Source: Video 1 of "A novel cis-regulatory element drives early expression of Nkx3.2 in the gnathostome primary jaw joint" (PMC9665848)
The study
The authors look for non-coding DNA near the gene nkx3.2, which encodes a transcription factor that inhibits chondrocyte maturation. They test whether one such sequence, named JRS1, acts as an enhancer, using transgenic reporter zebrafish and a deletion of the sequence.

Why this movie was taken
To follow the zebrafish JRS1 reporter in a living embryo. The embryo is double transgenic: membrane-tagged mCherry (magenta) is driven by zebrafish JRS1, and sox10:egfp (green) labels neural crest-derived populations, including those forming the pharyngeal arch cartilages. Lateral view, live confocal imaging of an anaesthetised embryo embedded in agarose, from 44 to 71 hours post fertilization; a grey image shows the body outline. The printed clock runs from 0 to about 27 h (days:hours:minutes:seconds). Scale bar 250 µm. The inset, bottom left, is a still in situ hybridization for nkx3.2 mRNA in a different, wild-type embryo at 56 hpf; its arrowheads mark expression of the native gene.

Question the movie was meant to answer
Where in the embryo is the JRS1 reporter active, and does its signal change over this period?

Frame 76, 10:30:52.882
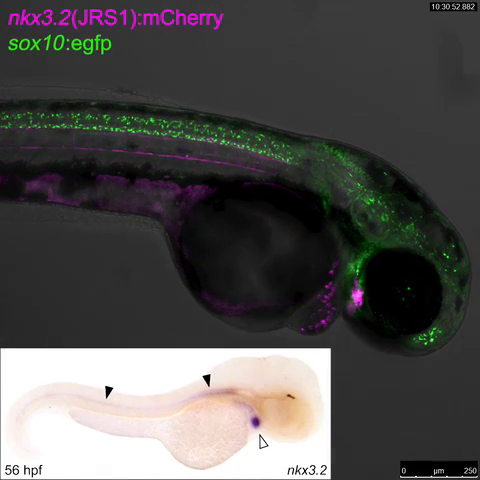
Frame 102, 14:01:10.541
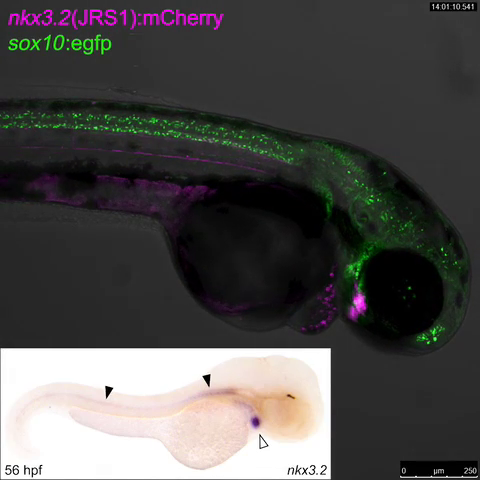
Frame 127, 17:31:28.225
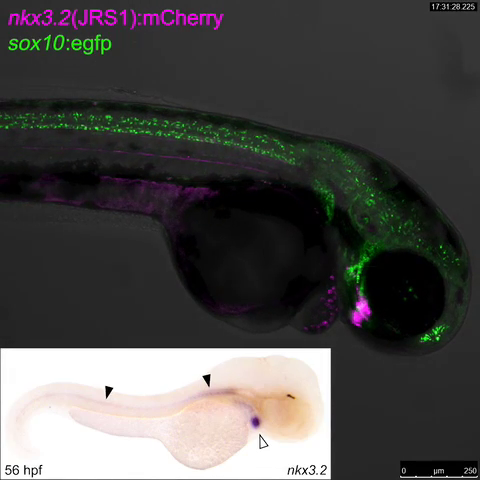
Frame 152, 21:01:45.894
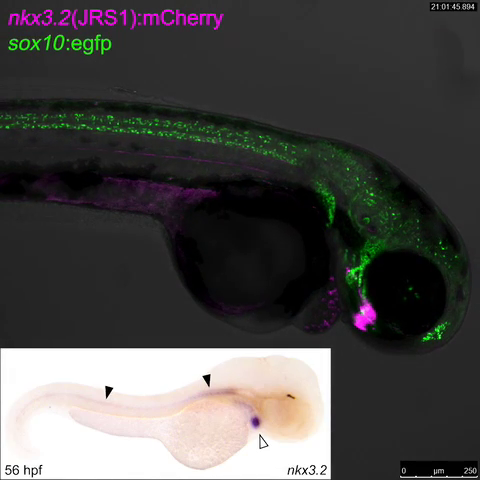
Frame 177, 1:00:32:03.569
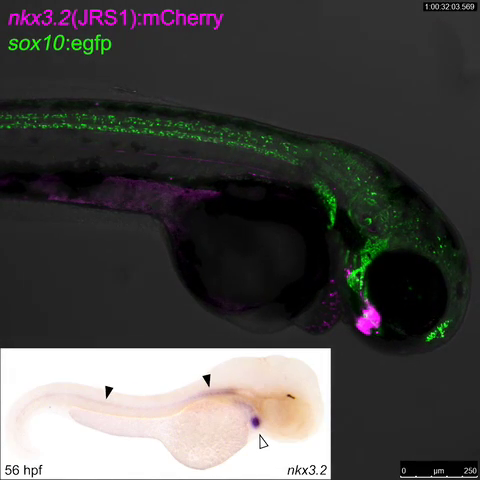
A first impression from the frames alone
A second JRS1-positive cell group appears hours after the first and matches it in brightness. Seen: at frame 1 there is one compact mCherry cluster. A dim haze appears on its yolk-facing side by about frames 67-76, gains cell-scale texture by about frame 102, nearly equals the core by frame 127 and then abuts it as a second lobe. From its first appearance it looks poorer in EGFP than the core. Inference: JRS1 may switch on in two waves, with a later sox10-low population (for example retroarticular, perichondrial or ligament precursors) joining the early joint core. Alternatives are labelled cells leaving the core, or deeper labelled cells, including the opposite joint, entering the imaged depth. The gradual gain in texture argues for real cells but not for their origin.

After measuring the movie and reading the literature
A second glowing patch joins the jaw joint
In the one zebrafish embryo filmed, a second patch of jaw-joint reporter signal appears beside the first about seven and a half hours in and grows bright, probably the inner or lower part of the same joint, though deeper cells coming into view cannot be ruled out.

Untested first: nobody can tell from this movie whether the second patch is new transcription, a separate lineage, or cells already present at another depth. It is one projected view of one joint in one embryo, with no second movie.

What is seen is solid. The jaw joint begins as one compact mCherry group beside the eye, and a second group joins it on the yolk-facing side. Its site is flat for 14 of 14 time points up to 6.5 h, leaves baseline at 7.5 h, about 51.5 hpf, and climbs smoothly; that hour holds in 14 of 15 measurement settings, the other giving 7.0 h. From frame 62 to 138 all 22 fits put it about 42 um from the core while the joint moves across the field, and it tightens from haze to a compact group. It is poorer in green than the core in 9 of 9 early frames, but the gap narrows late as core green falls. Later equality in brightness is partly display saturation.

The likeliest identity comes from the source paper. One cluster at 2 dpf becomes two masses flanking the interzone at 3 dpf, the medial one EGFP-poor; Fig 5J' shows two arms, one running into the palatoquadrate perichondrium, as the core does here. I infer that the newcomer is the medial or ventral side, near posterior Meckel's cartilage and the retroarticular process, where Fig 8 draws the enhancer. The text's double-labelled retroarticular cells sit awkwardly with a sox10-low reading.

Three results weigh against a second wave. Arch EGFP sharpens steadily from about 5 h, so clearing, focus or rearrangement could help reveal deeper same-side cells, although the lobe stays flat while that sharpening starts. The offset turns after frame 138. And nkx3.2 mRNA at 56 hpf is a single spot per side at low resolution.

The opposite joint is unlikely: the near mCherry stripe has no copy at the lobe's displacement in 14 of 14 time points, though no positive control proves a far stripe would show, and the green version was indecisive. Migration from the core lacks a visible bridge, but saturation hides any loss.

The nearest paper is the source itself, which shows the before and after. What remains new is the order and hour in one embryo. Kaede tracing of medial joint cells and ligament work cover later stages. The deciding tests are the original z-stack and photoconversion of the early core before 50 hpf.

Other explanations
(1) Same-side labelled cells already present deep to the core come into view by rotation, clearing or focus: about 25%, raised after a check. For: starts as a blur and sharpens; near arch EGFP sharpness climbs steadily from 5 h onward (0.17 to about 0.7); the offset vector turns late. Against: lobe intensity is flat for 14 of 14 time points while arch sharpening has already begun by 5 h; offset does not grow outward from the core; trunk and notochord sharpness show no matching step. Arch sharpening may itself be cartilage condensation. Not excluded. (2) Labelled cells leaving the core: about 10%. For: medial jaw-joint cells spread between 3 and 5 dpf (PMC5560048). Against: no travelling front or bridge seen, lobe already about 42 um away at first fit. Core saturation makes the loss test impossible. (3) Opposite joint in the projection: about 7%. For: joints are about 155-180 um apart (eyeballed, Fig 4), so about 14 degrees of roll gives this offset. Against: the near mCherry stripe (79-123) has no copy at the lobe vector (3-12) in 14 of 14 sampled time points, frames 102-195. The EGFP version was indecisive (11-16, same as neighbouring angles). No positive control shows that a far stripe would be visible. (4) Bleed-through, autofluorescence, drift or frame artefact: about 1%.

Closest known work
Nearest: PMC9665848 (source, opened): same line, same 2 dpf and 3 dpf end patterns. Left as new: only the order and hour of appearance in one embryo, about 51.5 hpf, about 42 um from the core. PMC5560048 (opened, passages): medial RAP-side joint cells photoconverted at 3 dpf spread, some entering palatoquadrate and perichondrium by 5 dpf; same region, later, sox10 label rather than JRS1. PMC12912267 (opened, passages): nkx3.2 with thbs4a in the joint-proximal jaw ligament at 5 dpf, attachment cells formed before 3 dpf; no 50-60 hpf imaging. PMC8376051 (opened, passages): RAP visible from 3 dpf, missing in nkx3.2 mutants. PMC9296026 and PMC9665842 not opened (search openings only).

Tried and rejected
Two-Gaussian fits before frame 58 hit parameter limits with no stable lobe. High-pass sharpness of the dim lobe beside a bright core was uninformative; fitted width used instead. EGFP ghost test indecisive. My first statement that there was no sharpening control problem was incomplete: it rested on trunk and notochord; the arch itself sharpens, so rival 1 was raised. No source-figure file was found in /data, so Fig 4 distances remain eyeballed. Searches 17-20, 23-25, 33 (titles and abstracts only) found no JRS1/nkx3.2 onset series or lineage trace for 50-60 hpf.

